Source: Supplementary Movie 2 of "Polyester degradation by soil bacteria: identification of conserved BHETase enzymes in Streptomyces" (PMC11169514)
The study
The authors ask whether Streptomyces soil bacteria act on BHET, a small building block of the plastic PET, and what part a secreted enzyme, LipA, plays. They compare wild-type bacteria, a lipA knock-out, strains overexpressing LipA variants, and a control without bacteria.

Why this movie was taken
It is the wild-type strain (S. coelicolor M145) of that time-lapse set. Spores were precultured for 48 h, and a small volume was added to rich liquid medium (TSBS) with 0.25 mM BHET and ampicillin in a clear-bottom 96-well plate, then spun down to settle. One panel, label-free bright-field, grey scale, 40x objective, 30 °C; there is no fluorescent marker. The paper describes the BHET particles (crystals) as diamond-shaped. One image every 15 min; the yellow clock (h:min:s) runs from 0:00:00 to 24:45:00. Scale bar 10 µm, bottom right.

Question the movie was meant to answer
What do the wild-type bacteria and the BHET particles look like over time when kept together, and does either change?

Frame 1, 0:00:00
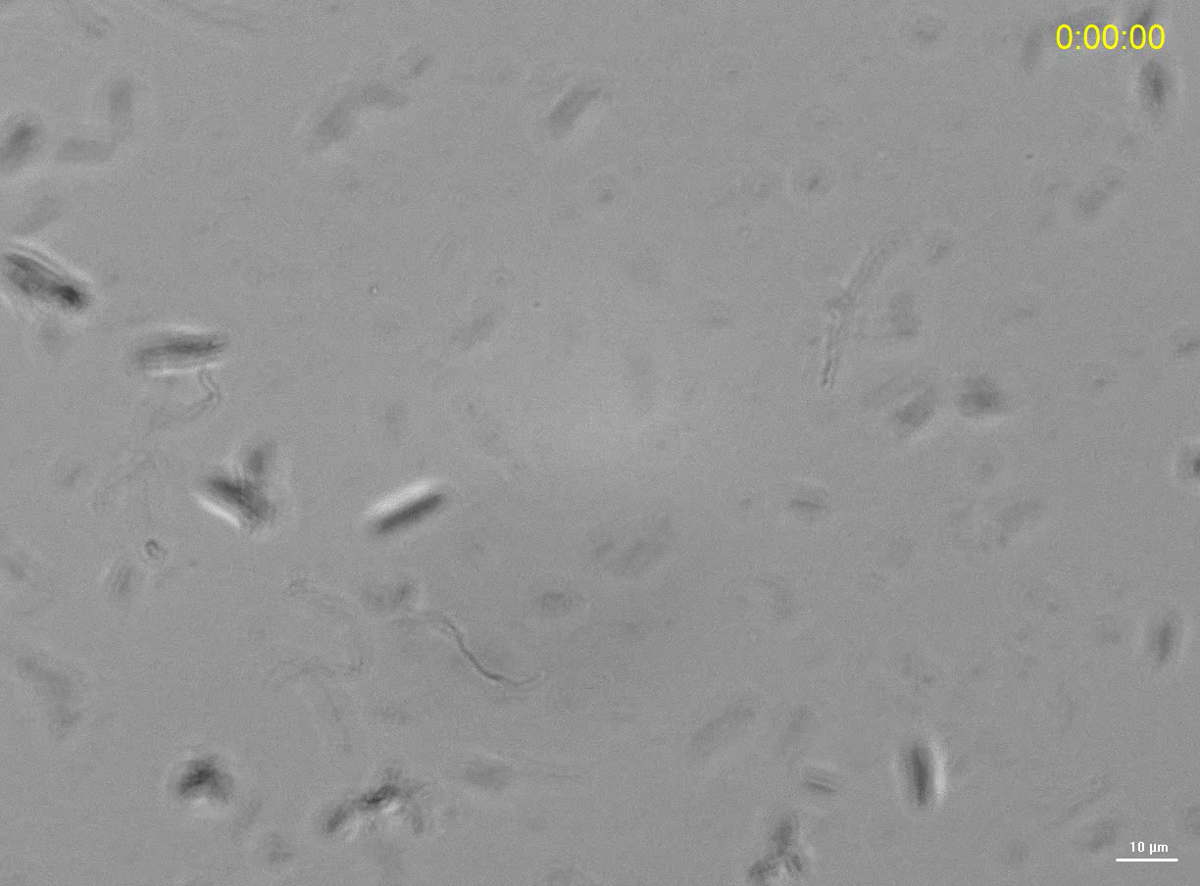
Two partners share this well: *Streptomyces coelicolor*, a soil bacterium that grows as branching filaments, and solid particles of BHET. Streptomyces hyphae are known to lengthen at their tips, branch into a mycelium and feed by secreting enzymes that digest material outside the cell. A secreted esterase such as LipA could cut BHET's ester bonds, giving MHET and then terephthalic acid and ethylene glycol. It would probably act mostly on dissolved molecules, so that the crystals shrink as they resupply the liquid. The rich medium feeds the bacteria anyway, so growth alone would not prove that they use BHET. Crystal loss would also need comparison with the cell-free control, since crystals can dissolve unaided.

At the start, bacterial biomass is sparse. Thin, wavy hyphae, some about 20 µm long, lie singly or in small loose groups, so the 48 h preculture has already carried at least some spores past germination. The thicker, straight-sided bodies, roughly 10–15 µm long, are probably BHET crystals, several perhaps seen edge-on rather than as diamonds. One hypha lies against such a crystal, but contact may simply come from the spin-down. Irregular dark clumps could be crystal aggregates, mycelium or both; many other objects lie out of focus. No degradation can be judged yet.

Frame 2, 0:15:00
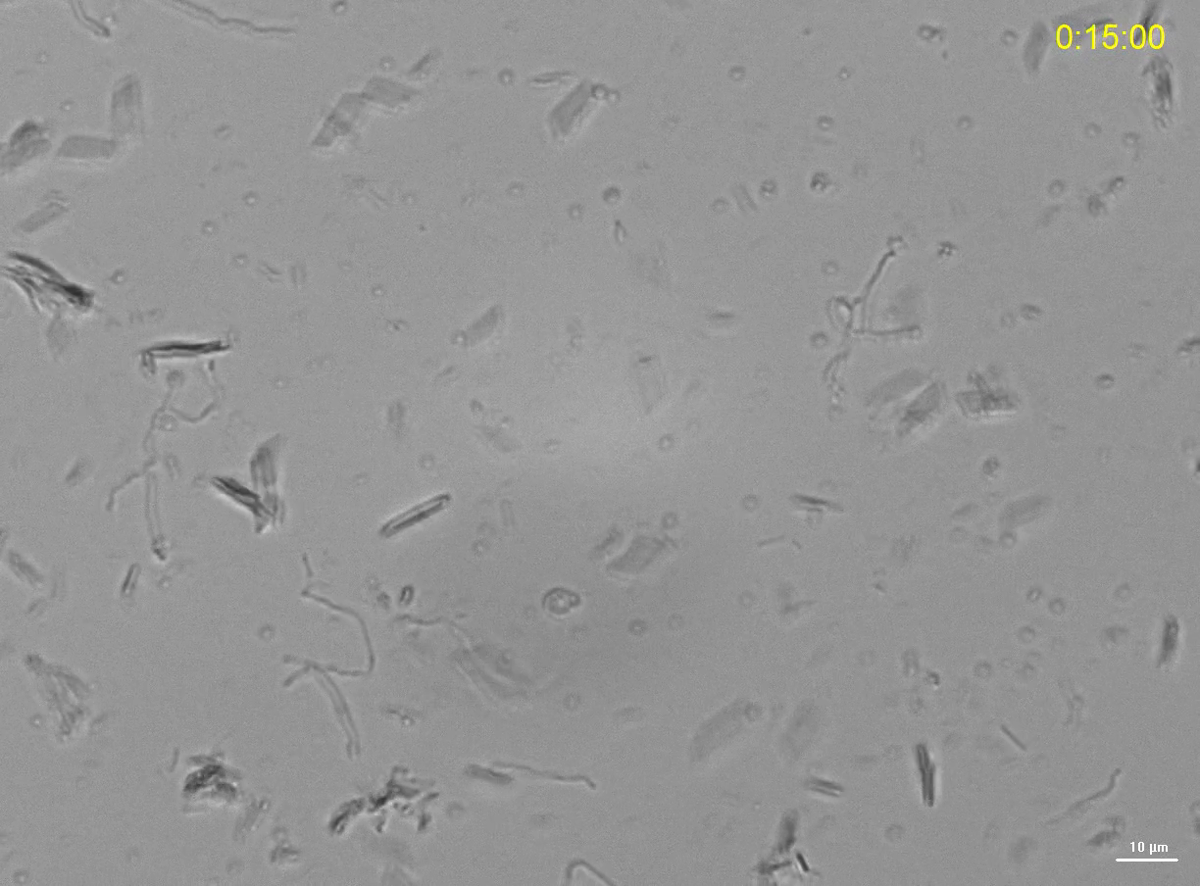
The two partners have probably changed little in these 15 minutes. Most of the apparent change comes from a sharper focal plane, so no new growth or crystal formation should be read from it.

The bacteria are already young branching mycelia: the hypha beside the crystal belongs to a filament system reaching roughly 30 µm away from it, and another shows several arms meeting near a common point. This fits tip extension and lateral branching during the preculture. In rich medium, tips could add perhaps a micrometre or two in 15 minutes, too little to separate from the focus change here.

BHET lies as thin plates, faceted and roughly rhomboid when flat and narrow bars when edge-on, and some earlier dark clumps resolve into stacked or crossed plates. Their edges look intact, giving no sign of erosion yet. The many small round bodies, about 1–2 µm, could be ungerminated or swollen spores, though medium particles are possible.

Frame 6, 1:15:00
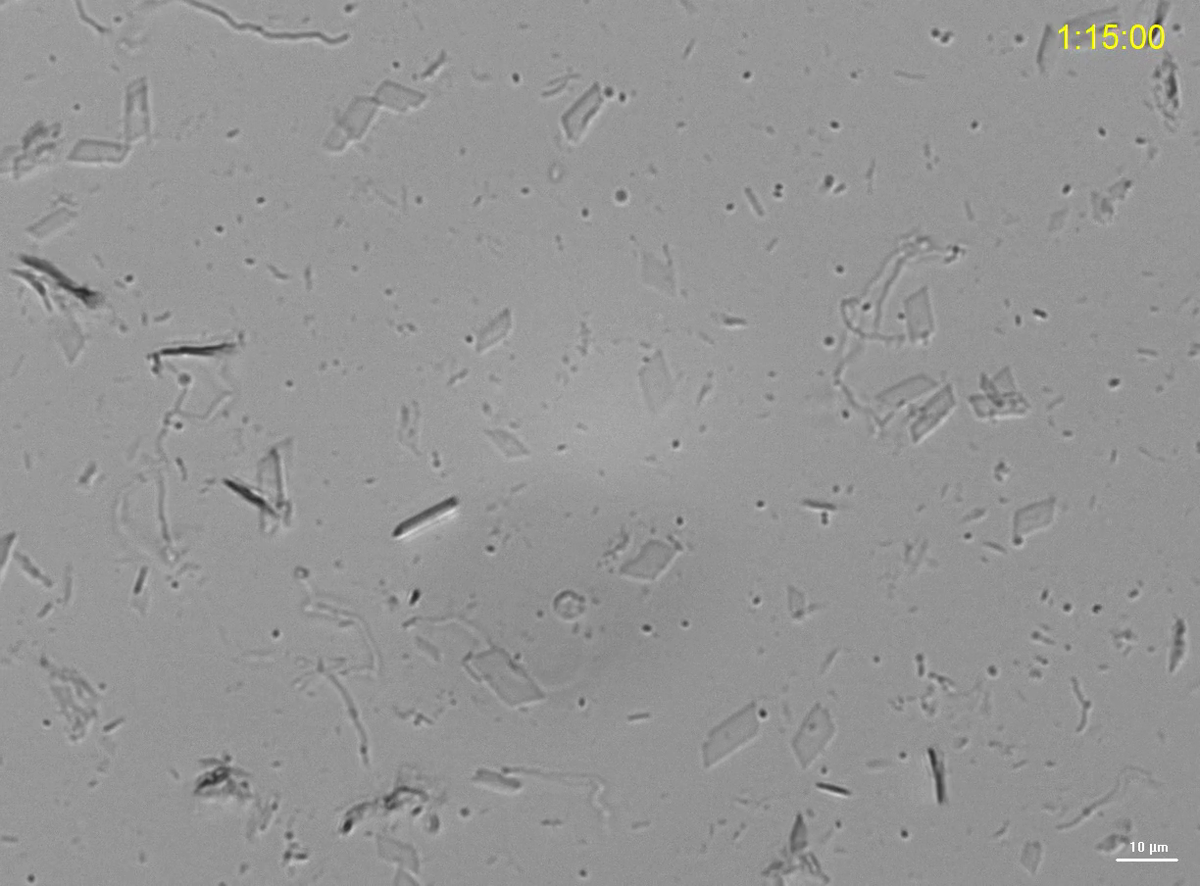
The mycelium has probably begun growing at its tips. Several hyphae gain roughly 5 µm at their free ends while their older parts stay in place: one beside a crystal near the lower edge now bends onward past its former end, and the branched system at right has lengthened toward nearby plates. In Streptomyces, DivIVA-based complexes direct new wall synthesis to tips, so this pattern fits active growth. The rate is provisional, because the focal plane kept settling toward the well bottom and can reveal hidden tips. Growth toward crystals could be chance.

BHET has not visibly been lost. The same plates persist, and their straight sides and sharp corners now show diamonds clearly; the crisper outlines come from focus, not crystal growth. Any enzymatic attack or dissolution is still too small to see.

The round bodies I sized at 1–2 µm were enlarged by blur: many are smaller dots or short rods, possibly spores, hyphal fragments or small crystals.

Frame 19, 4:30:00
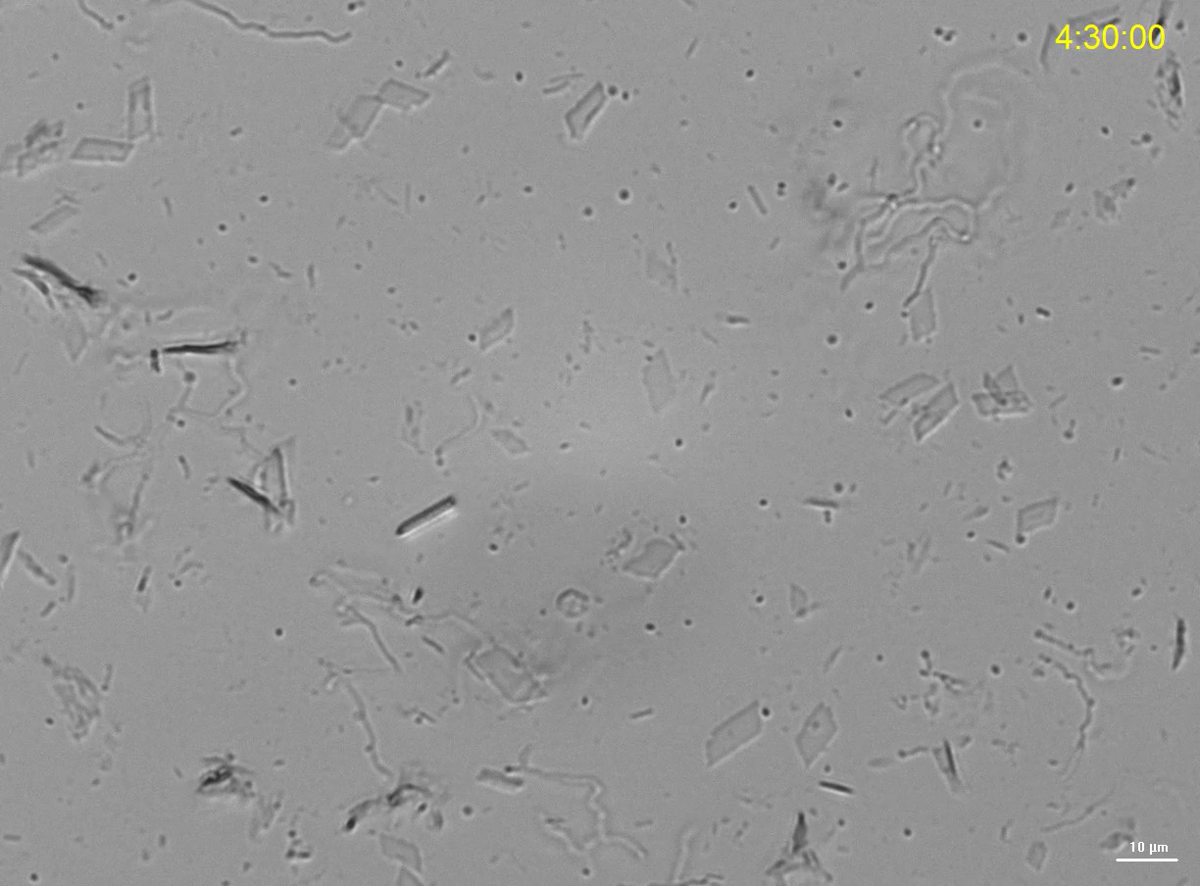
The bacteria are clearly growing and branching, while the crystals mostly persist. Near the lower right, a roughly 9 µm hypha becomes a branched filament about three times longer, and the thin hypha near the lower edge forks into new arms. Such branching multiplies growing tips, so biomass can accelerate on the rich medium alone.

The right-hand mycelium first extends an arm past the plates by perhaps 10 µm in an hour, which weakens any idea that it was seeking them. Between 3:00 and 3:30 it abruptly withdraws that arm and folds up farther away. Hyphae do not shorten by reversing growth, and nearby plates stay put, so it probably lost its hold and sprang back under growth-built tension. One arm then reaches the corner of a plate, perhaps by chance.

BHET keeps its main outlines, including where hyphae touch it, but the edges may be starting to give way. A plate near the centre, touched by no long hypha, deepens a notch along one side, and an isolated diamond at lower right has a slightly wavy edge. The loss is perhaps 5% of plate area, near the limit of what can be read. The long hypha at the upper edge barely lengthens, so not every filament is active.

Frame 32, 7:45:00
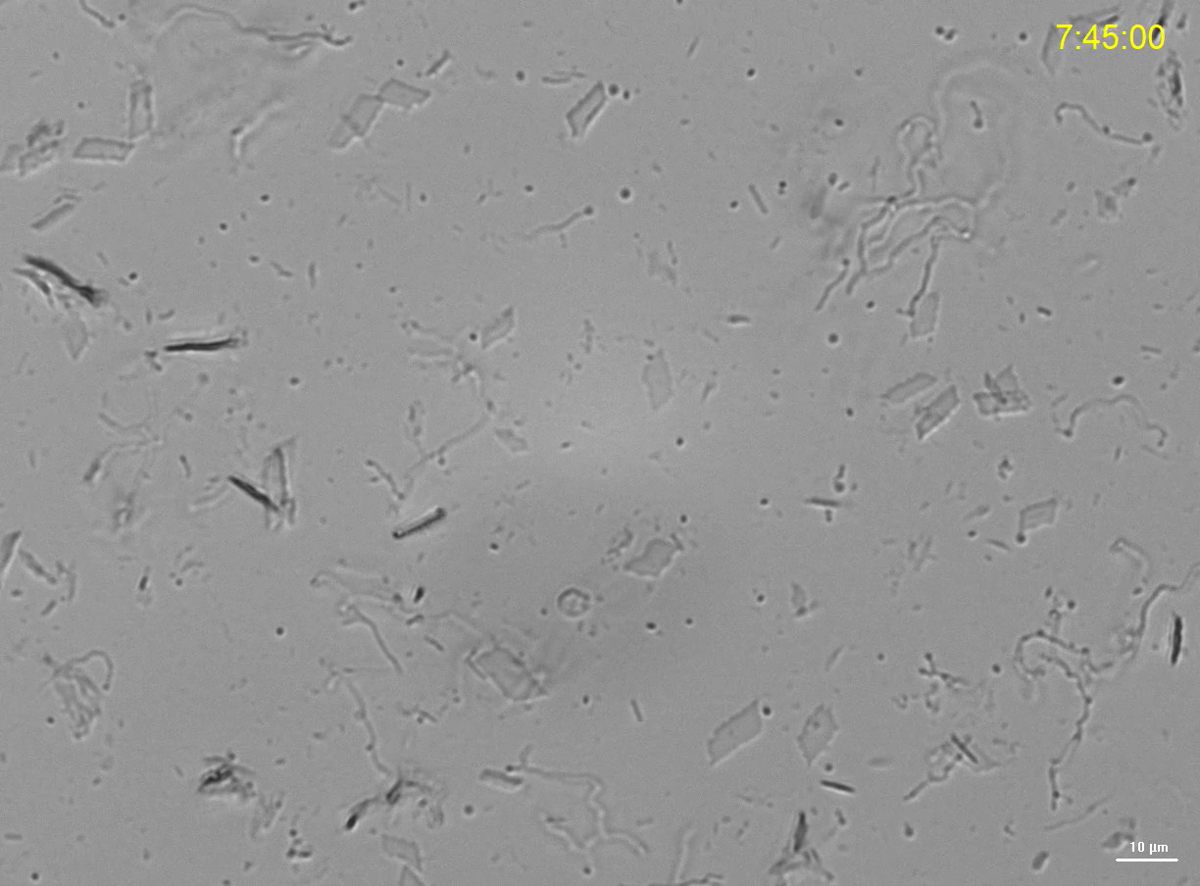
The mycelium keeps growing from both new and existing tips. At lower right the branched filament sends a long arm toward the edge of the view over several hours. In the centre-left, a thin hypha lengthens and branches, gaining a spray of short arms, which fits repeated branching behind advancing tips.

Not all the new biomass is growth. Several roughly 10–20 µm filaments appear within 30–60 minutes, too fast for tip extension, so they probably settled or swung into focus. The upper-edge hypha also abruptly rearranges by 7:45. Around the dark horizontal crystal at left, the hyphal loop disappears between 5:30 and 6:00 while the crystal stays, so that mycelium probably slipped free or out of focus.

BHET is beginning to erode. Isolated plates at lower right and near the centre stay in place, but their straight sides become scalloped and they have lost about 12% of their early area at steady focus, with no hypha touching them. Something acting through the liquid, enzyme or plain dissolution, would do this. The central bar shortens from about 12 to 10 µm; it also tilts, but the shortening begins before the tilt and before the nearby hypha reaches it. The reoriented lower-right crystal may have been pushed by growing hyphae.

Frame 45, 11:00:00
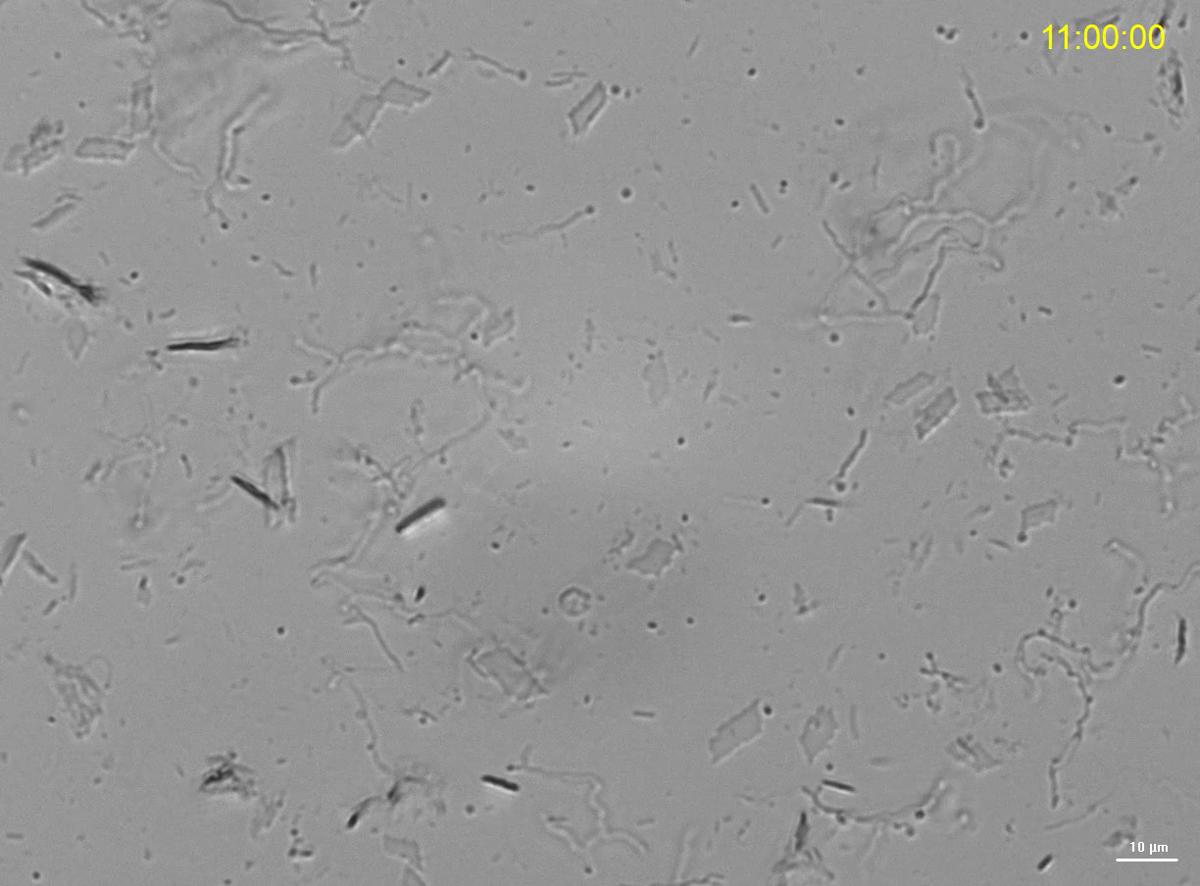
The mycelium keeps colonising the well floor, but unevenly. The centre-left filament system adds nearly 20 µm at about 5–6 µm per hour and forks at its front after 10:00, the clearest tip growth here. A hypha in the upper left advances until about 9:30, reaches a small particle and then stalls. The long filaments at lower right and along the lower edge barely lengthen. Local stalling, physical obstruction or hyphal ageing could explain this; nutrient exhaustion seems less likely while neighbours grow.

On the right, the hypha that already touches a BHET plate sends a branch away from the contact point, gaining about 9 µm by 10:15, so the plate does not hold it. Between 10:15 and 10:30 part of this mycelium abruptly lifts out of focus, while the hypha on the plate stays put. The curved upper-right hypha fades by 9:30, probably detached rather than lysed.

BHET erosion continues. Isolated plates are now about 20% smaller than early on, with toothed edges all round, and the touched plate loses its sharp corners at a similar pace, so contact gives no obvious advantage. The central bar stays near 10 µm in both its outlined and dark views, so its earlier shortening was probably real loss at its ends, with tilt adding little.

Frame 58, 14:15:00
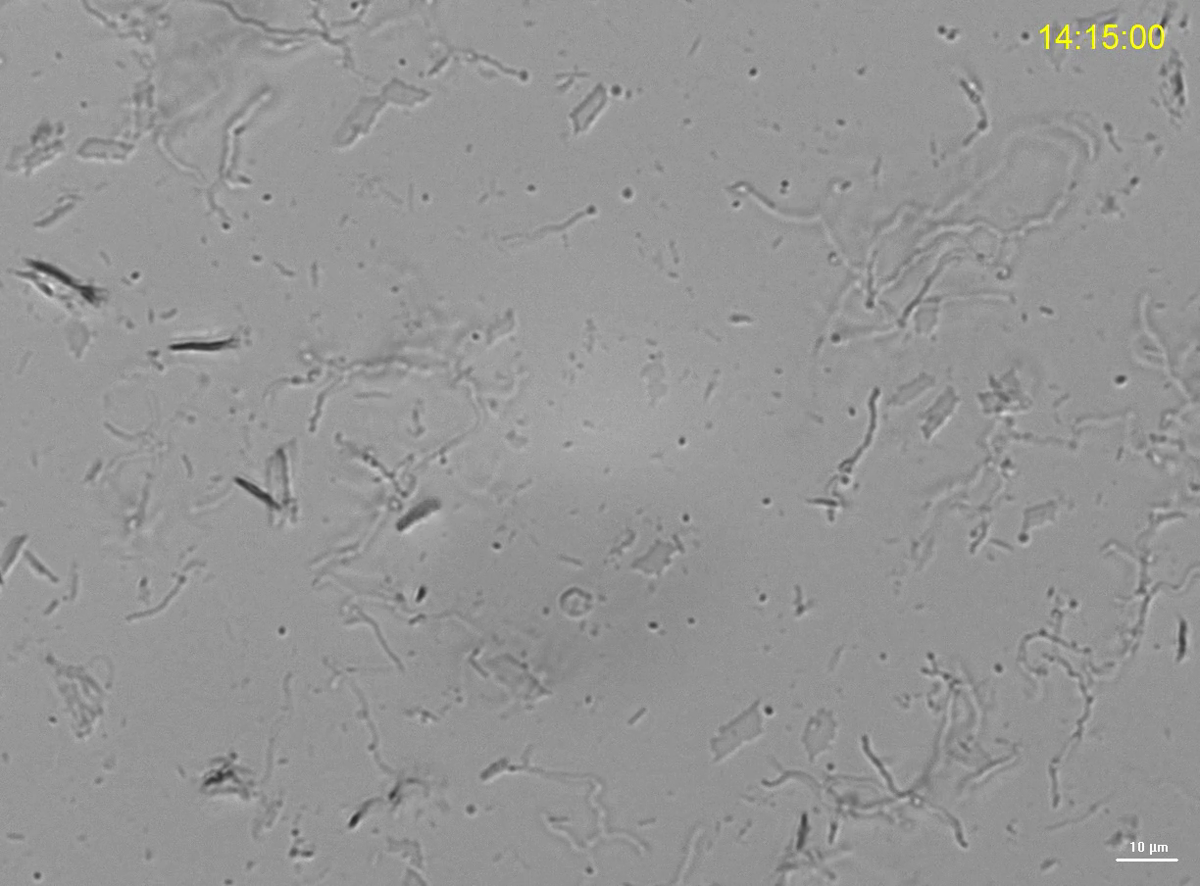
Tip growth is now concentrated in a few mycelia on the right. The large one drives an arm away from its crowded centre, gaining roughly 16 µm in just over 3 h (about 5 µm per hour), much of it by 12:30. It also puts out an arm of about 15 µm past the BHET plate it touches, so the plate is not a stopping point. A smaller hypha nearby gains about 7 µm, and new branches spread below the crossed plates and in from the right edge. The long lower-right filament's tip stays stalled, so activity is uneven.

The lower-right mycelium changes shape between 12:30 and 13:15, swinging into an upright bundle too fast for growth alone. Growing hyphae probably buckled or lost their hold, and they now hide or have displaced a nearby crystal.

BHET plates persist in number but are being eaten back. Isolated ones have lost more than a quarter of their early area and have deeply toothed edges, while staying in place and in focus. A faint central plate becomes pitted as well as ragged, away from visible hyphae, so diffusible enzyme or simple dissolution could explain the loss. The central bar shortens further, to about 8.5–9 µm, which also fits slow loss.

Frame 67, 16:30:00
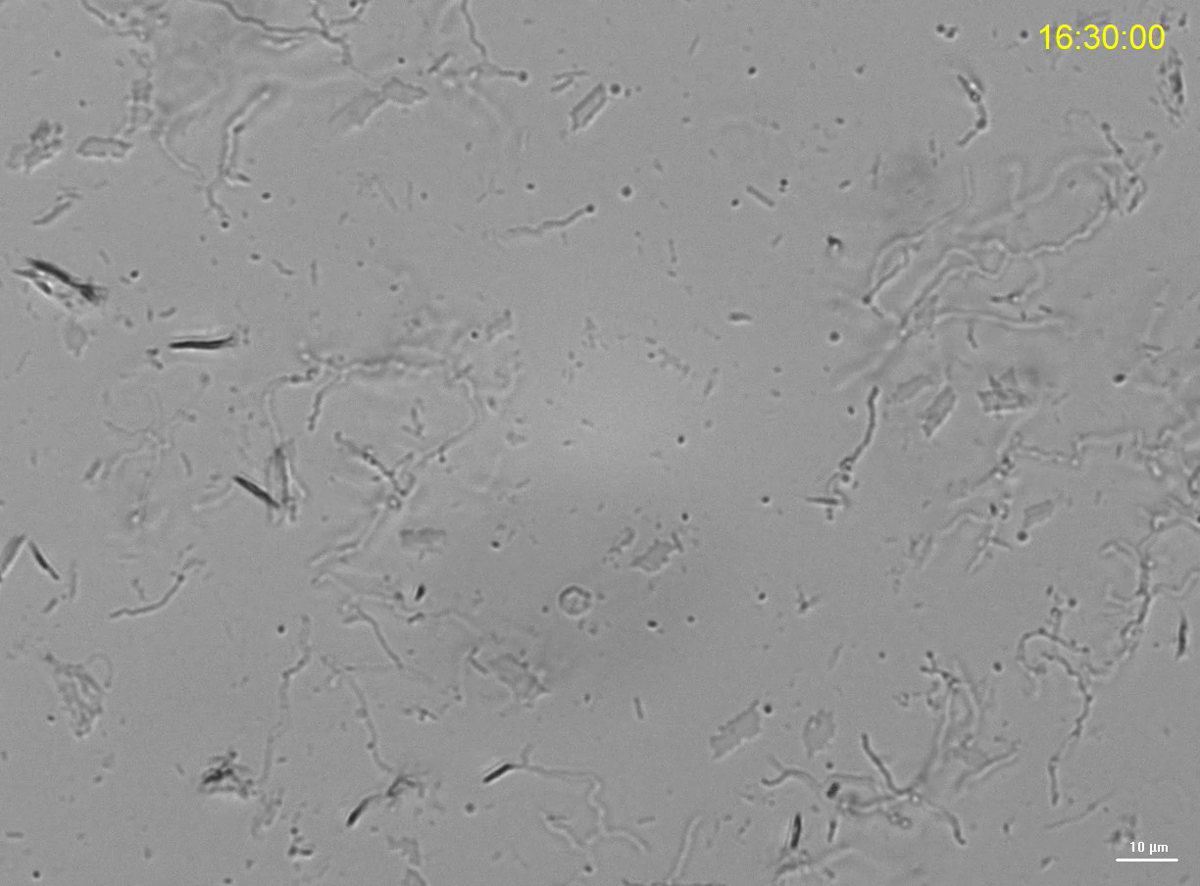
Tip growth now spreads across several mycelia, so the earlier concentration on the right has eased. At left, a curved hypha gains roughly 10 µm and reaches the upright BHET plate. A lower-left filament adds about 9 µm, while another enters from the upper edge. These gains fit several µm per hour.

The large right-hand mycelium again mixes growth with movement: its long left arm swings and then disappears between 14:30 and about 15:30, too fast for growth, probably having slipped out of focus. Its arm past the touched plate still advances. That plate becomes ragged and smaller until about 16:15, then is lost among the hyphae, so erosion and masking both contribute.

BHET loss is now widespread. Isolated plates have lost about a third of their early area while lying still. The central bar topples by 15:30 into a faint, flat plate only about 8 µm long. Its face is no longer than the bar had become, so that crystal has truly shortened from about 12 µm. The pitted central plate lifts at 15:00, stands on edge as a dark rod until 16:00, then collapses into a row of granules by 16:30. This breakup follows hours of thinning and lies away from visible hyphae; unaided dissolution cannot be excluded here.

